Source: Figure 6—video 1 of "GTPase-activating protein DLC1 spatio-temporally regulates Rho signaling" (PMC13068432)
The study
The authors ask how DLC1, a GTPase-activating protein that binds focal adhesions and the plasma membrane, takes part in Rho signalling in REF52 rat fibroblasts, using knockout cells, Rho biosensors and light-controlled Rho activation.

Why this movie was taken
To follow DLC1 at focal adhesions when contractility is acutely manipulated. DLC1 knockout cells rescued with mCherry-DLC1 also express miRFP-paxillin (focal adhesion marker) and optoLARG, which recruits a Rho-activating GEF domain to the membrane in blue light. Two panels show the same close-up, colour-coded for fluorescence intensity: by the figure layout, paxillin left and DLC1 right (panels are unlabelled; warmer colours presumably mean brighter). The whole field shown is stimulated transiently (50 ms pulse per frame, about 7.5 min according to the figure legend); the start of stimulation is not marked in the frames seen. One frame per 15 s, clock 00:00 to 31:30 min:sec. Printed scale bar 2 µm (the caption says otherwise).

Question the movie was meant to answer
Do paxillin and DLC1 signals at focal adhesions change before, during and after the light stimulation, and how do the two compare?

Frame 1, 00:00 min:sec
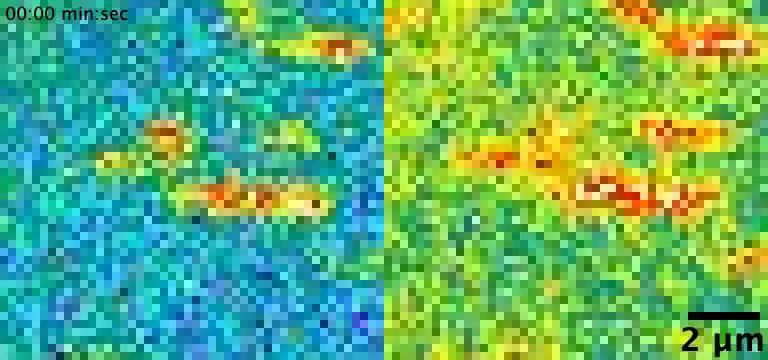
This fibroblast grips its substrate through focal adhesions, where integrins connect through adaptors such as paxillin and talin to contractile actin bundles. RhoA drives myosin II contraction through ROCK and actin assembly through formins, and in other work the resulting tension enlarges and reinforces adhesions. DLC1 speeds Rho's GTP hydrolysis and so switches it off. Because it binds adhesions, it could act as a local brake whose strength depends on how much DLC1 sits there. OptoLARG will push the other way, bringing a Rho-activating GEF domain to the membrane in blue light. The test is whether DLC1 follows paxillin as contractility rises and falls, or is gained and lost independently.

At the start, presumably before stimulation, the cell already has several adhesions, and the rescued DLC1 concentrates at them. The longest is a roughly 4 µm streak marked by both proteins, and its elongated shape, nearly parallel to its neighbours, suggests existing stress-fibre tension. The match is not exact: a small adhesion just above this streak is weak in paxillin but clear in DLC1, so their ratio probably varies between adhesions. DLC1 also gives a higher signal between adhesions, consistent with a membrane or cytosolic pool, although separate display scaling could contribute.

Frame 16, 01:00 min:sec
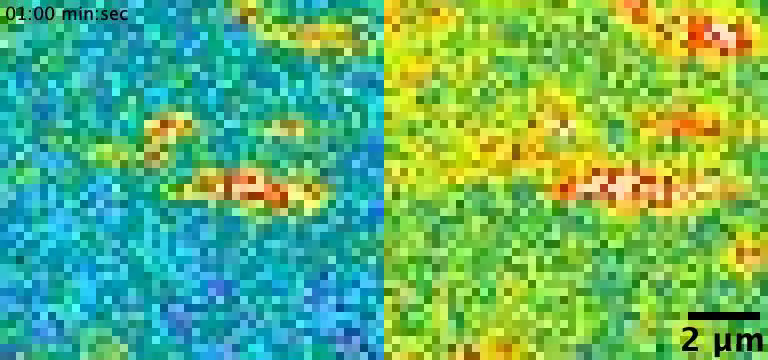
The adhesions hold close to a steady state over this minute, with no sign yet of the coordinated gain or loss expected from a surge in contractility. All the main adhesions persist, and the longest keeps its length and orientation in both paxillin and DLC1. Its brightest spots shift from frame to frame, but no more than the noise. In other fibroblasts, paxillin exchanges with the cytosol within seconds to tens of seconds, so this constancy probably reflects balanced binding and release rather than fixed molecules.

The small adhesion above the long streak stays modest in paxillin but clear in DLC1, which supports a real difference in ratio between adhesions. The adhesion at the top loses some paxillin signal by 00:30 and only partly recovers, while its DLC1 stays strong; one adhesion is too little to show independent regulation. The adhesions shift slightly together, which suggests drift rather than sliding under tension.

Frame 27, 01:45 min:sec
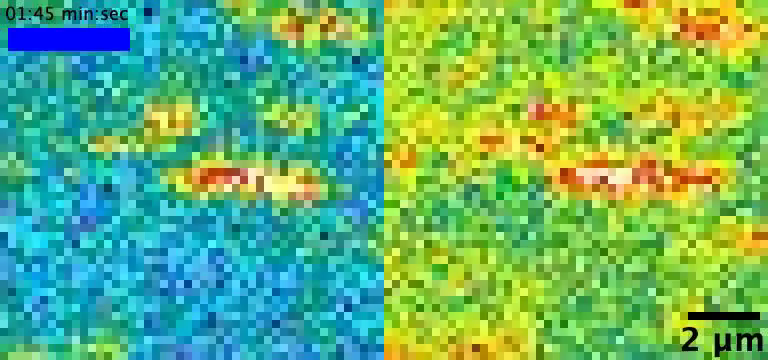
Blue-light activation of Rho has probably just begun, but the adhesions do not yet respond clearly. A solid bar appears at 01:30 and remains at 01:45; it presumably marks stimulation, making the earlier frames the unstimulated baseline. In other work, light-driven membrane recruitment takes seconds and Rho activation follows within tens of seconds, whereas myosin tension and adhesion growth build up more slowly. At 15 s after the bar appears, the cell may therefore already have more active Rho without remodelled adhesions.

The longest adhesion keeps its length and orientation in both paxillin and DLC1, and its bright spots still shift no more than they did at baseline. DLC1 looks somewhat weaker at the top adhesion and at the small one above the long streak, but that dimming began by 01:15, before the bar, so it cannot be credited to Rho. Only a sustained decline across several adhesions would suggest DLC1 release.

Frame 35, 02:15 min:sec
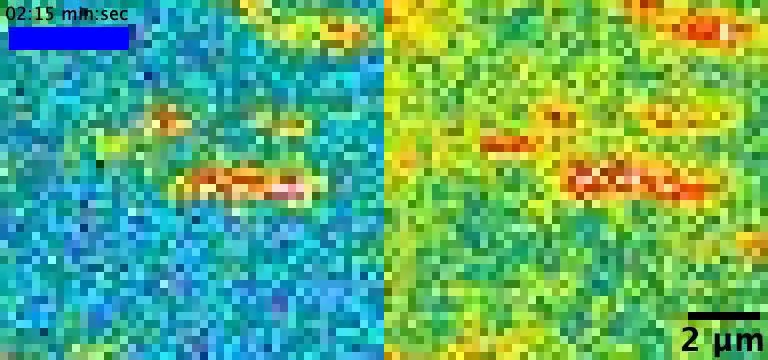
The adhesions have still not visibly remodelled about 45 s after the bar appeared, so any extra active Rho has not yet produced a measurable change in paxillin or DLC1. The longest adhesion keeps its length and orientation in both proteins. Its paxillin looks weaker at 02:00 but is back by 02:15, with the brightest part now toward the other end, a fluctuation no larger than the baseline noise.

DLC1 shows no general release either: at the top adhesion it is strong again at 02:00 and 02:15, so the dimming noted there earlier was transient. The small adhesion just above the long streak has less DLC1 signal than at 01:45, but its neighbour to the left holds a clear DLC1 streak despite faint paxillin, again suggesting that the ratio differs between adhesions. The lag is plausible if Rho must first drive ROCK, myosin and actin to build tension, though neither Rho activity nor force is seen here.

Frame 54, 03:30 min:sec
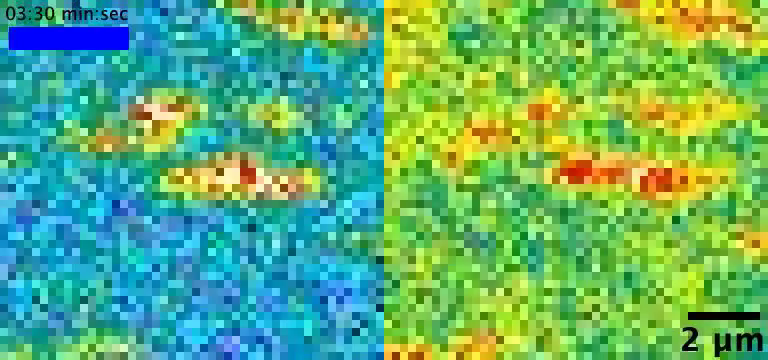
Reinforcement by Rho-driven tension may now be starting: about two minutes after the bar appeared, some adhesions hold more paxillin without a matching gain in DLC1. The clearest case is the small adhesion above the left end of the long streak. Its paxillin stays high from 02:30 onward, and by 03:30 it covers a larger area, reaching toward its left neighbour. The long streak also looks richer in paxillin from 03:00, with little change in length. The small adhesion to the right only fluctuates, so the response is not uniform.

DLC1 does not follow. The left neighbour's compact DLC1 streak at 02:15 becomes diffuse and only partly re-forms, while the long streak and top adhesion look slightly weaker by the end. That neighbour's high DLC1 relative to paxillin was therefore not a stable property. Tension could be recruiting paxillin while DLC1 binding stays flat or falls, but bleaching or noise could also explain so small a DLC1 decline.

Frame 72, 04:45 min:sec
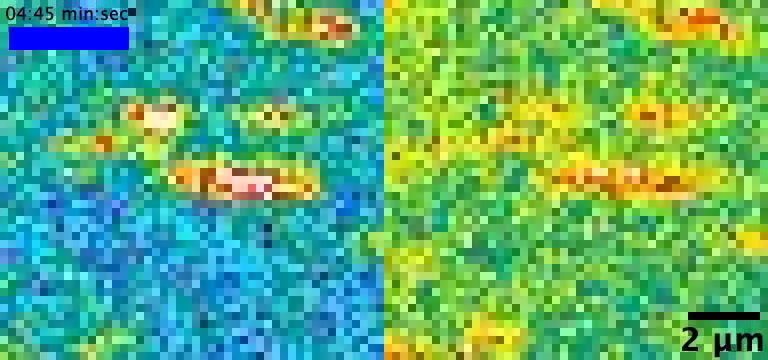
Paxillin is still building up in the adhesions more than three minutes after the bar appeared, while DLC1 stays a little below its starting level, so the two are diverging. The long streak gains a brighter paxillin core from 04:15 to 04:45 at nearly constant length, which suggests denser packing rather than elongation. Paxillin also rises in the top adhesion after 04:00. The left pair keeps its gain too: the compact adhesion above the left end of the streak stays strong, and its left neighbour still holds more paxillin than before stimulation.

DLC1 in the long streak looks weakest at 04:45, but averaged over the adhesion it has been about as low since 03:00, so this is a small, steady step down rather than progressive thinning; the left-hand patches become diffuse. In other work DLC1 binds the folded R8 domain of talin and is released when force unfolds it [PMC6054372], and paxillin binds the same R8 surface [PMC4938799], so tension or competition could produce this divergence and weaken the local brake where contractility acts. But DLC1 is also lower between adhesions, so bleaching or loss from the whole membrane pool remains possible. Recovery after stimulation would argue against bleaching.

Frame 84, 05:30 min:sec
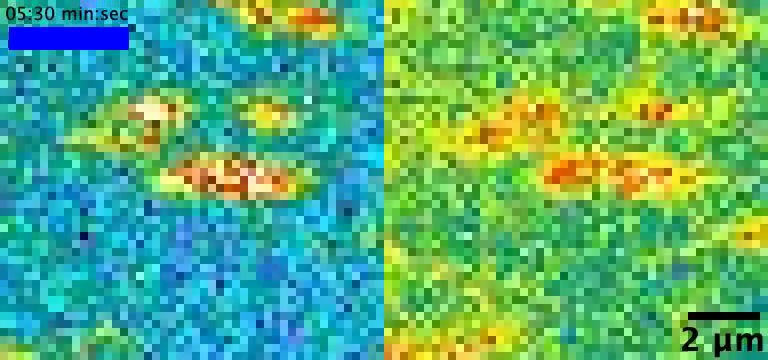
The adhesions keep their extra paxillin about four minutes into stimulation, and DLC1 stays slightly below its starting level without falling steadily. In the long streak, DLC1 regains some bright spots at 05:00 and 05:15 and looks split into two clusters at 05:30, but averaged over the adhesion it remains as low as at 04:45 and is lowest at 05:30. The paired adhesions above its left end have clearer DLC1 at 05:00, fade at 05:15 and are clearer again at 05:30, flicker typical of noise and exchange.

Paxillin in the long streak stays high at nearly constant length, though its brightest core at 05:15 is more evenly spread by 05:30. This fits an adhesion already reinforced under tension. The modest DLC1 deficit is shared by the surrounding membrane or cytosolic pool, so it need not reflect release from the adhesion alone. DLC1 presumably keeps exchanging with that pool, so most of the brake remains at these adhesions, but with less DLC1 for each unit of paxillin than before the light.

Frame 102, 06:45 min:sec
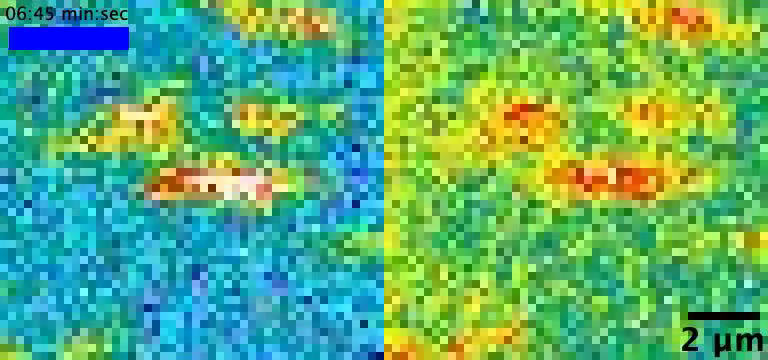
Five minutes into stimulation, the long adhesion is still recruiting paxillin, and its DLC1 is recovering toward the starting level rather than leaving. Its paxillin core brightens and broadens, most strongly at 06:30, and stays intense at 06:45 without lengthening. Continued packing fits sustained Rho-driven tension, though neither tension nor Rho activity is measured here. DLC1's two clusters fill in to a continuous streak by 06:00 to 06:30, then concentrate toward the middle at 06:45. This weakens the idea that contractility strips DLC1 progressively from adhesions: after a small early deficit, binding recovers while paxillin keeps accumulating.

The smaller adhesions are being reinforced as well, though not in step. Paxillin is now rising in the small right-hand one, whose DLC1 still lags below its starting level, and it stays high in the left pair. The top one has less paxillin at 06:30 while its DLC1 is strong, a mismatch that local turnover or noise could explain. All the adhesions have also moved together in one direction since the light came on, by about 0.7 µm for the long one; contraction pulling them along would fit, but stage drift could contribute.

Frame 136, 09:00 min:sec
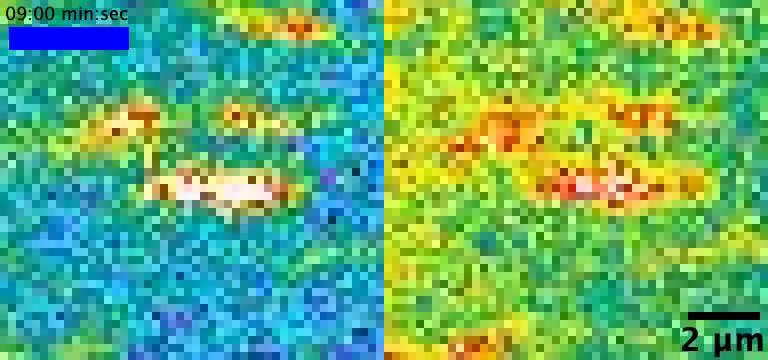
About 7.5 minutes after the bar appeared, with the bar still on, the long adhesion is at its most heavily loaded so far, and its DLC1 has recovered from the early deficit to about its starting level or slightly above. Its dense paxillin core spreads toward the left end by 07:15 and fills most of the streak at 09:00, with little lengthening. DLC1 strengthens in the same streak from 07:00 to 07:45 and stays there despite shifting bright spots, while the pool beside it remains low. The negative regulator therefore returns late, probably because a reinforced adhesion offers more binding sites, but its gain is smaller than that of paxillin. Whether its GAP activity also rises is not visible.

The smaller adhesions are reinforced too. The left pair has held extra paxillin for several minutes and is now gaining DLC1, strongest around 08:15 to 08:30. The small right-hand adhesion has roughly one and a half times its starting paxillin above background, with DLC1 back to its starting level. A faint adhesion at the right edge shows DLC1 with little paxillin. Reinforcement is thus shared, though it began later in the right-hand adhesion, and the whole group has now moved about 1 µm in the same direction.

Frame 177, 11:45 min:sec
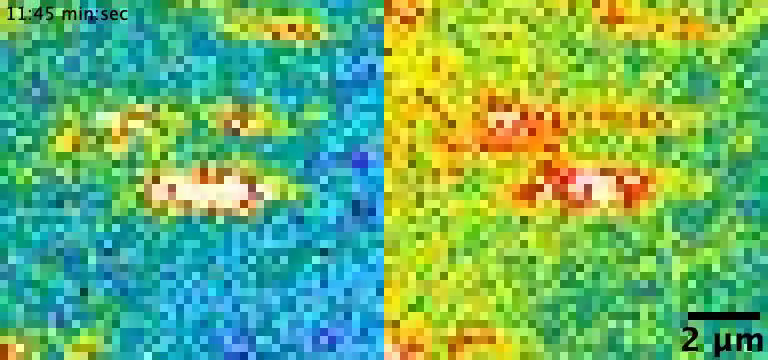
The adhesions stay reinforced up to the end of stimulation: in the long one the dense paxillin core persists to 11:45, and DLC1 remains along the same streak near or slightly above its starting level, ending as a bright, compact cluster. The bar is last present at 11:30, so stimulation lasted about 10 minutes and at most 15 s of darkness have passed. OptoLARG must leave the membrane and Rho, then myosin tension, must decay before paxillin would be expected to fall, so its persistence here is unsurprising.

The left pair's DLC1 keeps rising and is highest from about 09:45, while its paxillin fluctuates, eases and looks patchy at 11:45. The small right-hand adhesion keeps its extra paxillin. DLC1 enrichment therefore extends beyond the long adhesion and need not match paxillin moment by moment. Because DLC1 prefers folded talin R8 in other work [PMC6054372], tension-exposed talin sites are an unlikely cause; more talin in a larger adhesion, or binding elsewhere, is possible. The surrounding DLC1 signal also rises on the side toward which the adhesions are moving and falls on the opposite side, so redistribution of the membrane or cytosolic pool could contribute.

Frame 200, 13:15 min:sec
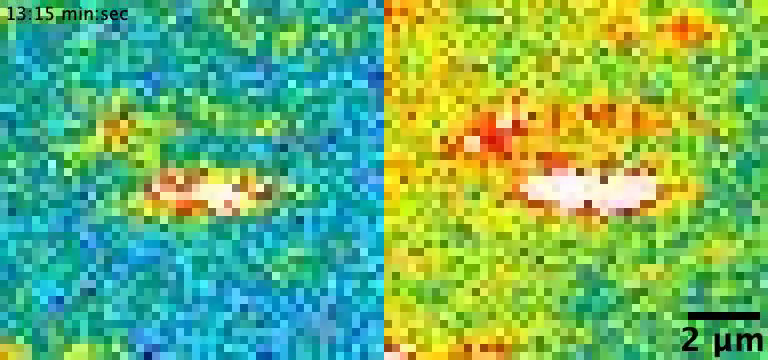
The adhesions are losing the paxillin they gained now that Rho activation has stopped, and DLC1 stays behind or accumulates as paxillin leaves. Within about two minutes of the light ending, paxillin has fallen well below its starting level in the top adhesion, fading most clearly after 12:15. In the left pair and the small right-hand adhesion it has dropped back to roughly its level before stimulation, and the long streak starts to lose paxillin at its left end. OptoLARG release and decaying ROCK-myosin tension probably destabilise the paxillin sites, though tension is not measured.

DLC1 does the reverse in the long streak, rising steeply from 12:00 and filling it with dense signal by 13:00 to 13:15, its strongest level yet. It holds in the left pair and the fading smaller adhesions. Opposite changes in one adhesion argue against focus or bleaching, although DLC1 also rises between adhesions, so a larger membrane pool may feed part of the gain. In other work DLC1 binds talin R8 while it is folded and is lost when force unfolds it [PMC6054372], and paxillin binds the same R8 surface [PMC4938799]. Refolding and freed sites could therefore favour DLC1 on relaxation, placing a Rho brake on adhesions as they give up tension.

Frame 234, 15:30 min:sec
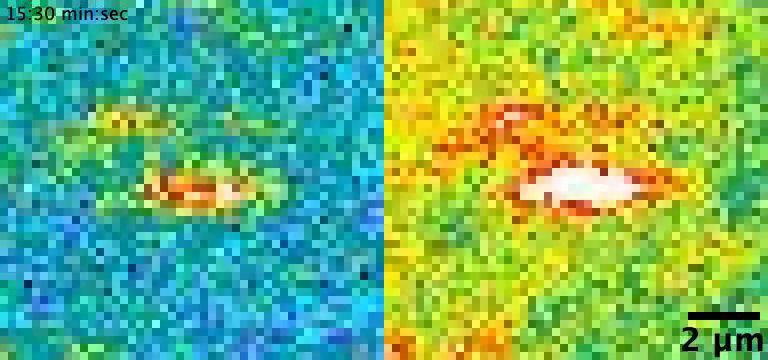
With Rho activation off for about four minutes, the long adhesion has shed nearly all the extra paxillin it gained under stimulation, while DLC1 stays enriched. Its dense paxillin core is lost mostly by 13:30 and does not rebuild, apart from a brief spot at 14:00. The remaining streak is still clear at 15:30, so this looks more like relaxation than complete disassembly, probably as myosin tension decays. DLC1 holds its high level throughout, drawing slightly toward the middle by 15:30; its signal is at the top of the display range, so a further rise would be hidden.

The left pair keeps paxillin near its starting level, with strong DLC1 that at times reaches toward the long streak. The small right-hand adhesion regains paxillin briefly at 13:30 before fading below its starting level, and the top adhesion goes on losing paxillin. The sustained mismatch supports DLC1 binding partners that outlast, or become more available after, paxillin loss. This would leave GAP at relaxing adhesions, though its activity is not measured.

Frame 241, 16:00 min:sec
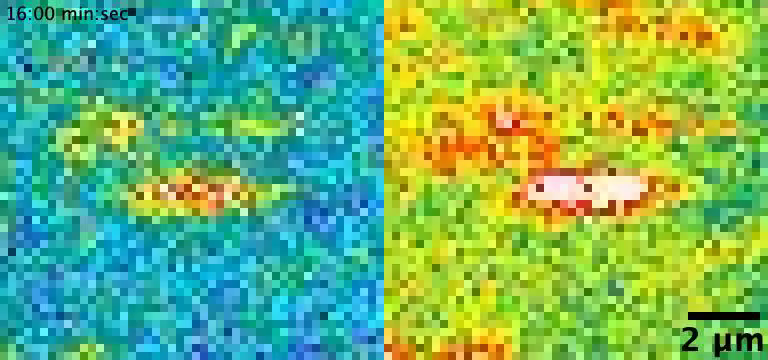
About four and a half minutes after Rho activation stopped, the adhesions hold a relaxed state in which less paxillin is bound but DLC1 stays abundant, and these 30 s are too short to show whether either is still changing. The long adhesion keeps a moderate paxillin streak, close to its level before stimulation, without rebuilding its dense core. Its DLC1 remains near the top of the display range, and the slight dip in the middle at 16:00 is too brief to count as release.

The smaller sites are also still in place. Both members of the left pair hold modest paxillin with clear DLC1, and the small right-hand adhesion shows a thin paxillin streak again at 16:00 alongside DLC1. The fading I described there at 15:30 was therefore not a final loss. Integrins and core adaptors probably persist at these sites while paxillin exchanges on and off at lower occupancy, and DLC1 may be retained by a partner other than paxillin, such as folded talin. Neither partner binding nor tension is visible here.

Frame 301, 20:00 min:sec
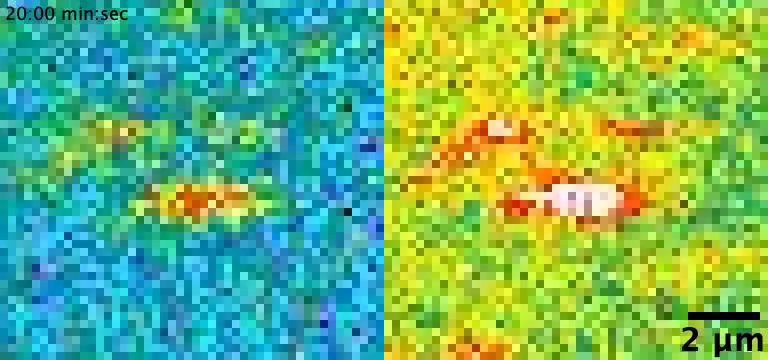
DLC1 is slowly leaving the long adhesion, several minutes after paxillin began to fall, so its post-stimulation enrichment looks like a delayed phase rather than a fixed new level. Through 16:30 its densest signal fills most of the streak, but from 17:15 to 19:15 that region narrows and breaks up. By 20:00 it has partly re-formed as a compact cluster, still weaker than the peak but above its starting level. Paxillin meanwhile fluctuates along a slightly shorter streak and eases to about its level before stimulation, without rebuilding its dense core. Both proteins are therefore still declining gradually rather than holding a settled state.

The smaller adhesions still differ. The left pair keeps modest paxillin and DLC1 along an oblique band, while the right-hand one has only faint paxillin by 20:00 but a clear DLC1 streak. Some DLC1 partners probably persist as the adhesions relax, with binding slowly returning toward baseline once tension has decayed, though tension is not measured.

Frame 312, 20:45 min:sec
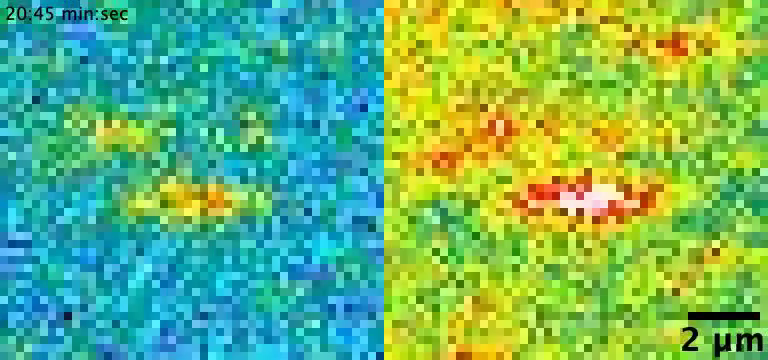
DLC1 is probably still slowly leaving these adhesions about nine minutes after Rho activation stopped, now at the smaller sites as well as the long one. In the long adhesion, the dense DLC1 cluster breaks up at 20:15, then partly re-forms, and by 20:45 it occupies only the middle, flanked by weaker signal. The left pair's oblique DLC1 band thins into separate patches, and the right-hand streak that was clear at 20:00 becomes diffuse. Each dip is close to the frame-to-frame noise, so the shared direction matters more than any single frame.

Paxillin in the long adhesion is slightly weaker at 20:45 but keeps a similar length, so the adhesion persists as both proteins' occupancy eases. At the top, DLC1 is clearer from 20:15 and shrinks to a small spot at 20:45, with almost no paxillin. This fits DLC1 binding a partner other than paxillin, and uneven exchange rather than uniform bleaching.

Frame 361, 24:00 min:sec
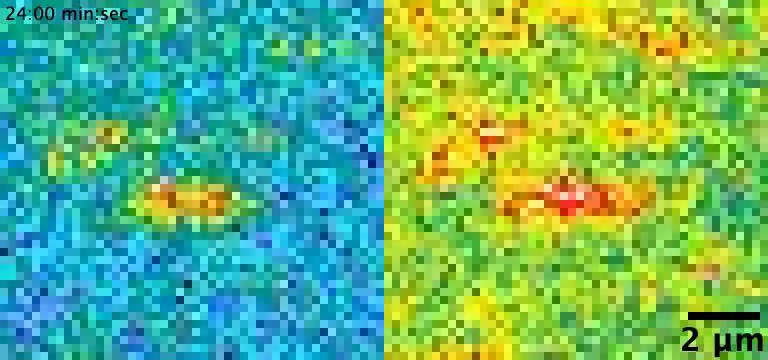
About twelve minutes after Rho activation stopped, the long adhesion has not disassembled, but both proteins have declined further: its DLC1 is back to about its starting level, and its paxillin has dropped somewhat below its own. Paxillin dips at 22:15 to 22:30, gathers near the right end, then refills most of a slightly more compact streak by 23:15 to 24:00, still with less than at 20:00. The core adhesion probably keeps exchanging paxillin under residual tension. DLC1 is dense again at 23:15, but by 24:00 only a few peak pixels remain in the middle; the rebound is brief within a downward trend that has run since the post-stimulation peak.

The smaller sites also hold on while easing. The left pair's DLC1 band fades at 22:15 and returns by 23:15, and the right-hand adhesion keeps diffuse DLC1 with almost no paxillin. That mismatch still favours a DLC1 partner other than paxillin, leaving some GAP at weakly loaded sites, though its activity is not measured. A steady loss of both signals this long after the light could also include some bleaching.

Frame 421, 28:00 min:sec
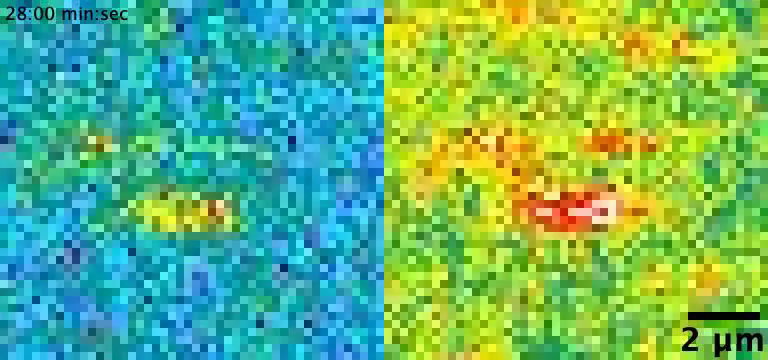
Some sixteen minutes after Rho activation stopped, the long adhesion keeps DLC1 close to the level it had before stimulation, with paxillin below its own starting level. The drop I flagged at 24:00 deepens slightly at 24:30 and then partly reverses: DLC1 is clearer by 26:00, and from 26:30 to 28:00 it holds a bright core in part of the streak. This is a small fluctuation, well short of the post-stimulation peak, when dense signal filled the whole adhesion. Paxillin also dips at 25:15 and partly recovers in a more compact streak, so the two proteins move together here and no longer in opposite directions; slight focus changes or ordinary turnover would explain this as well as any new recruitment.

The smaller sites differ. In the left pair, paxillin shrinks to one small spot from 26:30 as the DLC1 band becomes diffuse after 27:15, while the right-hand site has a clear DLC1 streak at 28:00 with almost no paxillin. DLC1 probably binds a scaffold that outlives paxillin there, perhaps talin. The adhesions are also nearly stationary along the direction in which they moved during stimulation, consistent with low contractile pull.

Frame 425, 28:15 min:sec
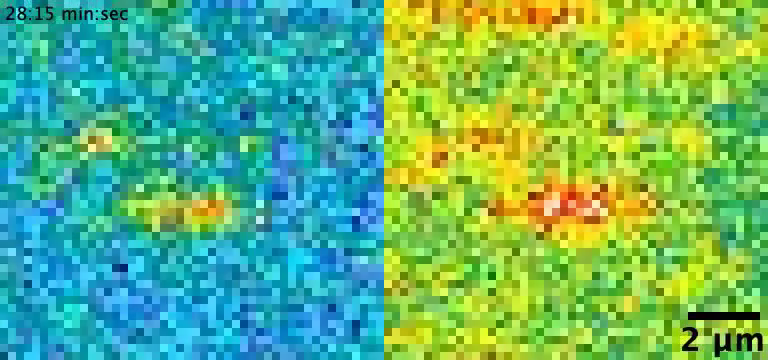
The long adhesion stays in the same relaxed state, with DLC1 near its starting level and reduced paxillin, and these 15 s show only the flicker expected from exchange and noise. Its DLC1 is slightly weaker than at 28:00, with the densest part in the middle and weaker signal toward both ends. Paxillin keeps its length and gathers toward the right end without rebuilding the stimulated core. The left pair likewise retains its single small paxillin spot within diffuse DLC1.

The right-hand site changes most: its DLC1 streak, clear at 28:00, has almost vanished into the surrounding signal, and paxillin remains barely detectable. One frame at this faint site is therefore weak evidence for a longer-lived scaffold. DLC1 there may bind only briefly, or a slight focus change may have hidden it. The case for DLC1 retention independent of paxillin rests mainly on the long adhesion in the minutes just after the light went off, when DLC1 stayed high for many frames as paxillin fell.

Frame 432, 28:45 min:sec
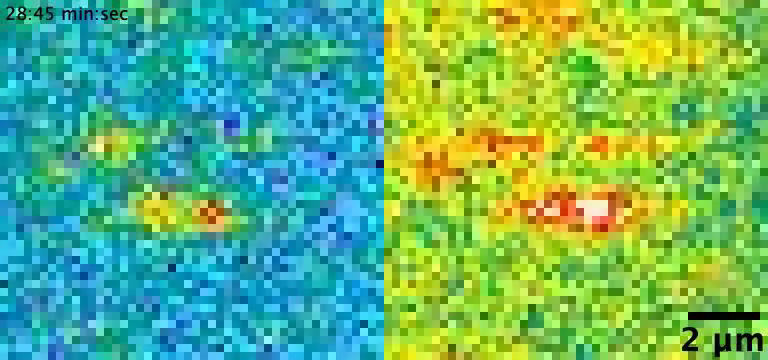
DLC1 is still held at both the long and the smaller adhesions about seventeen minutes after Rho activation stopped. The right-hand site regains a DLC1 streak at 28:30 and keeps it at 28:45 with only faint paxillin, so the near-disappearance I described at 28:15 was a brief dip. The left pair's DLC1 also sharpens from diffuse signal into a clearer band while its paxillin remains one small spot. Because both sites sharpen together, a slight focus change or noise could explain part of the recovery.

The long adhesion keeps DLC1 at about its starting level, far below the post-stimulation peak. Its paxillin spreads evenly at 28:30 and then looks split into two clusters at 28:45, within the usual flicker and without regaining its stimulated density. DLC1 molecules probably keep exchanging on a scaffold that persists under low tension, though neither exchange nor the scaffold is seen here.

